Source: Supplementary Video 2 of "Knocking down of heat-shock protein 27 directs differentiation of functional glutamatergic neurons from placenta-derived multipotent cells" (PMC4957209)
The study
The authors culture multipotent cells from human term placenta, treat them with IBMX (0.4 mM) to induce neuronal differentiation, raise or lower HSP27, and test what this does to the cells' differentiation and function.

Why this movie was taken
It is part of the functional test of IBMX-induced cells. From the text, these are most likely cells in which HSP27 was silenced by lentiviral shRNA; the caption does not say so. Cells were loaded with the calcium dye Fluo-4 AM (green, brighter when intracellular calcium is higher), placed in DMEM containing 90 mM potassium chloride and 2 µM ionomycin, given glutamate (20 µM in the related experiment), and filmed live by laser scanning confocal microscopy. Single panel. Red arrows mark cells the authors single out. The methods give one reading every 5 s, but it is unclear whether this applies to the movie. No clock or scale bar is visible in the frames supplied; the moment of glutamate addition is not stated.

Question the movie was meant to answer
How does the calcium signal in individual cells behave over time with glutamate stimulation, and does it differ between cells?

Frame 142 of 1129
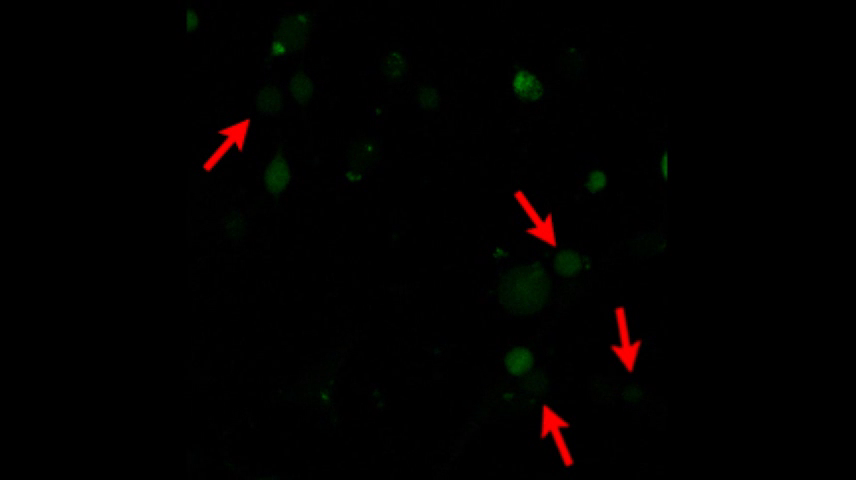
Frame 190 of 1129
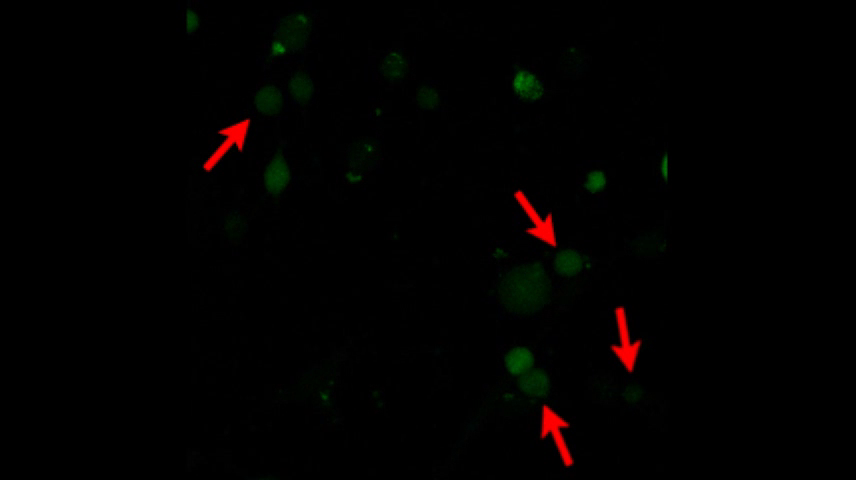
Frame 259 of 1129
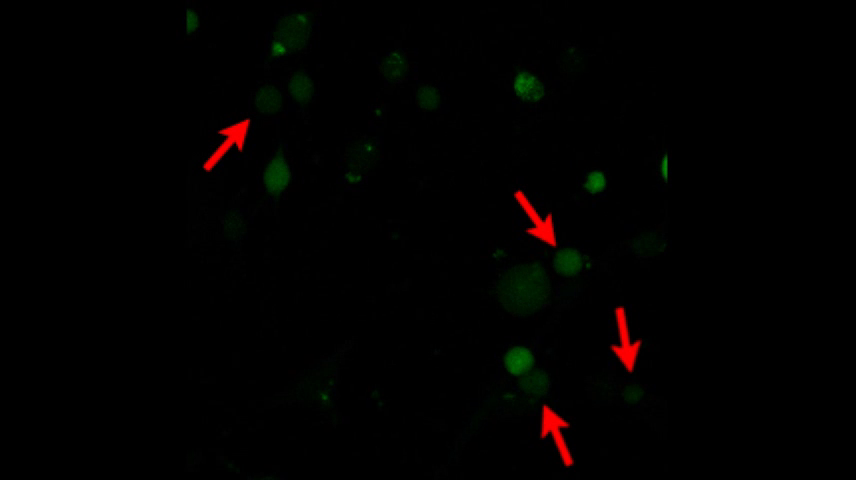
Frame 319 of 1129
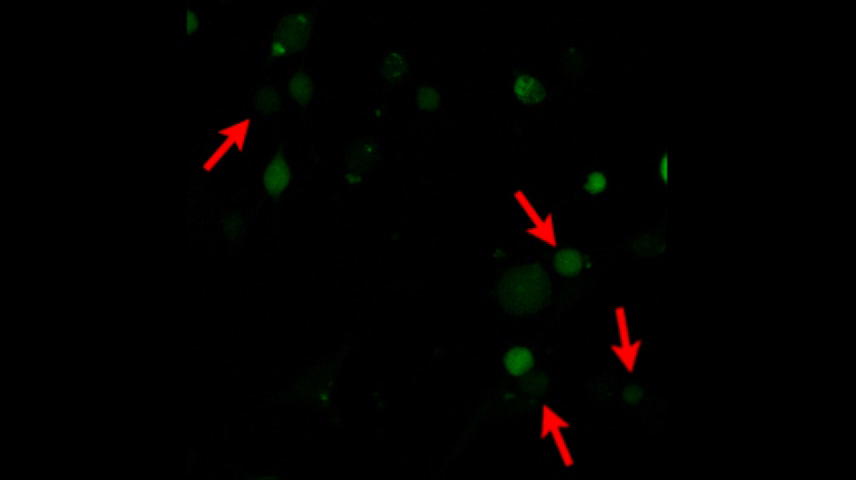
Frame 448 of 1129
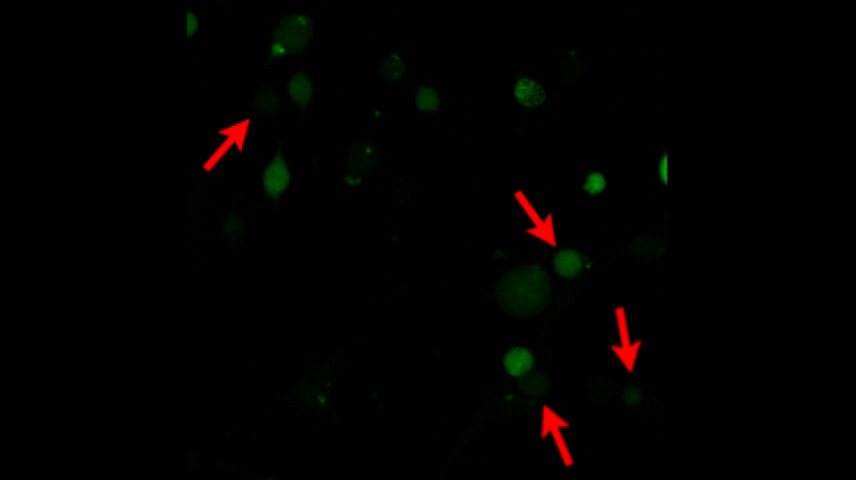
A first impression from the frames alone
One cell pulses three times, each pulse smaller and the gap longer, while the cell it touches never follows. Seen: the cell peaks near frames 210, 505 and 900, with falling amplitude and gaps of about 300 and then 390 frames. The touching cell shows only the slow rise and ebb. Established: gap-junction-coupled cells often share calcium or IP3 signals, and mesenchymal progenitors can oscillate spontaneously. Inference: a damped, slowing store oscillator that survives 90 mM potassium and ionomycin would be unexpected, and the pair may be uncoupled. Dye saturation in the brighter neighbour, or overlap in projection without real contact, could hide coupling.

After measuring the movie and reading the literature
One cell flashes thrice; its neighbour stays out
In one movie of stem-cell-derived, neuron-like cells, 1 of 17 measured cells raised its calcium three times while the neighbour that appears to touch it showed only one long swell, but a steady fading of the pulses is not established and such independent behaviour is already known in related stem cells.

What cannot be shown comes first. The movie cannot tell where the calcium comes from, whether the two cells truly touch, whether they are coupled, or when glutamate was added. The other movie has no calcium dye. Everything below concerns one pair in one field.

The lower arrowed cell does pulse three times, at frames 205, 515 and 895, rising 2.6 to 3.6 fold over local baseline. It is 1 of 17 bodies measured to do so; 13 of 17 show one broad swell instead, two of these with a late spike. Gaps are 310 and 380 frames. If images are 5 s apart, which is uncertain, that is about 155 and 190 s. Local, arrow-free image shifts stay within about half a pixel, so focus or motion is unlikely.

The neighbour shows a single swell peaking at frame 365. In its far half, 0 of 3 pulses stand out from pulse-free stretches. Injected copies show that a 20 per cent response would have been seen at each pulse, while 10 per cent is marginal at the later two. Its near edge does rise, beyond the null at 2 of 3 pulses. That signal fades with distance from the pulsing cell and is best read as blur or overlap, but it counts against a claim that the neighbour 'never' follows. One other adjacent pair behaved alike in 1 spike.

A damped, slowing oscillator is not supported. The second and third pulses are 19.3 and 17.0 raw, but equal or reversed if dye fell to about 0.7 or less, and true dye loss is unknown. The fall from first to second does survive, so some run-down is possible. Two gaps lengthen by chance half the time, and spike intervals are random in four studied cell types.

Full independence is not shown either: some separated cells rise near the first pulse, and others share a late spike, so triggers may be common.

The authors describe 'intermittent Ca2+ influx and efflux' in arrowed cells and read it as synaptic transmission. Figure 6A gives one trace per condition; Figures 4 and 7 show markers and a model. The supplement was not supplied.

The nearest work I opened reports asynchronous slow oscillations and silent cells in human adipose stem cells with the same dye. Another finds less dye transfer after one neuronal protocol. What remains new is a single example in another cell source and bath. It is a caution against reading such pulses as network signals, not a discovery.

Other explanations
1. Damped, slowing store oscillator. For: raw amplitudes fall and the second gap is longer. Against: 1 cell, 3 pulses; second and third are equal or reversed at plausible dye loss. Stores untested. About 15%.
2. Coupling present but weak or hidden. For: the near edge exceeds the null at 2 of 3 pulses. Against: the far half shows 0 of 3 and a 20% response would be seen. A response below about 10%, shared IP3 without release, or dye saturation cannot be excluded. About 20%.
3. No real contact (overlap or different heights). For: single optical section; near-edge signal fits blur. Against: outlines abut. About 35%; if so, the missing response says nothing about coupling.
4. Focus or motion. Against: local shifts at most about 0.5 px, and NB area changes smoothly from 441 to 494 and back to 437 pixels. Below 3%.
5. A shared stimulus starts pulse 1. For: UL and c393 rise with it. Against: UL ignores pulses 2 and 3 and 13 of 17 show only slower maxima or late spikes. About 40% for pulse 1 only.
6. Ionomycin or high-K+ stress causes the slow hump. Plausible, untested.
Rivals overlap, so their figures need not sum to 1.

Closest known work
Nearest: PMC5397732 (opened): human adipose MSCs with Fluo-4, asynchronous oscillations, cell-specific frequency, some silent, about 2 min each. What is left as new: one example in induced placenta-derived cells, reportedly in high K+ and ionomycin, beside an apparently touching silent cell.
PMC7487424 (opened): one small-molecule neuronal protocol (NIM-2, not NIM-1) lowers Cx43 and dye transfer in human MSCs; no calcium recording of pairs in the passages read.
PMC8533133 (opened): differentiation changes the fraction of oscillating adipose cells and the interval; across days, not within one record.
PMC2917103 (opened): interspike intervals are random in 4 cell types.
PMC12369127 (opened): not oscillating in mature adipocytes derived from MSCs. PMC5671755 (opened, a check, references only; abstract): spontaneous transients in human midbrain stem cells. PMC8930865 (opened): same group, later plate-based calcium assay.

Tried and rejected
Global spline regression of NB on LOW: unstable. Far-half coefficient -0.127±0.021 to +0.007±0.025 and whole-cell -0.083±0.016 to +0.053±0.018 depending on knots; roll null p about 0.22. Not used.
Small results against a clean null: NB far half +2.1±0.8 grey at pulse 2 is 2.6 fit SE, but ordinary against the empirical null (0.21). Unrelated cells also give nonzero fits (c427 -5.7% at pulse 1; c596 +2.0 to +2.6%, null fractions 0.05 to 0.13; dim LOWL +13.7% and +9.6% at pulses 1 and 2, +11.4% at the MID spike), so fit SEs are too small.
Dye-loss correction by c528: that cell drifts about 8 px, so a range of losses was used instead. Global registration may be anchored by static arrows; replaced by local crops. Rise direction within LOW: 4.5 frames or less, under one reading, uninformative. Searches found no single-cell report of pulses under ionomycin plus high K+; weak evidence.

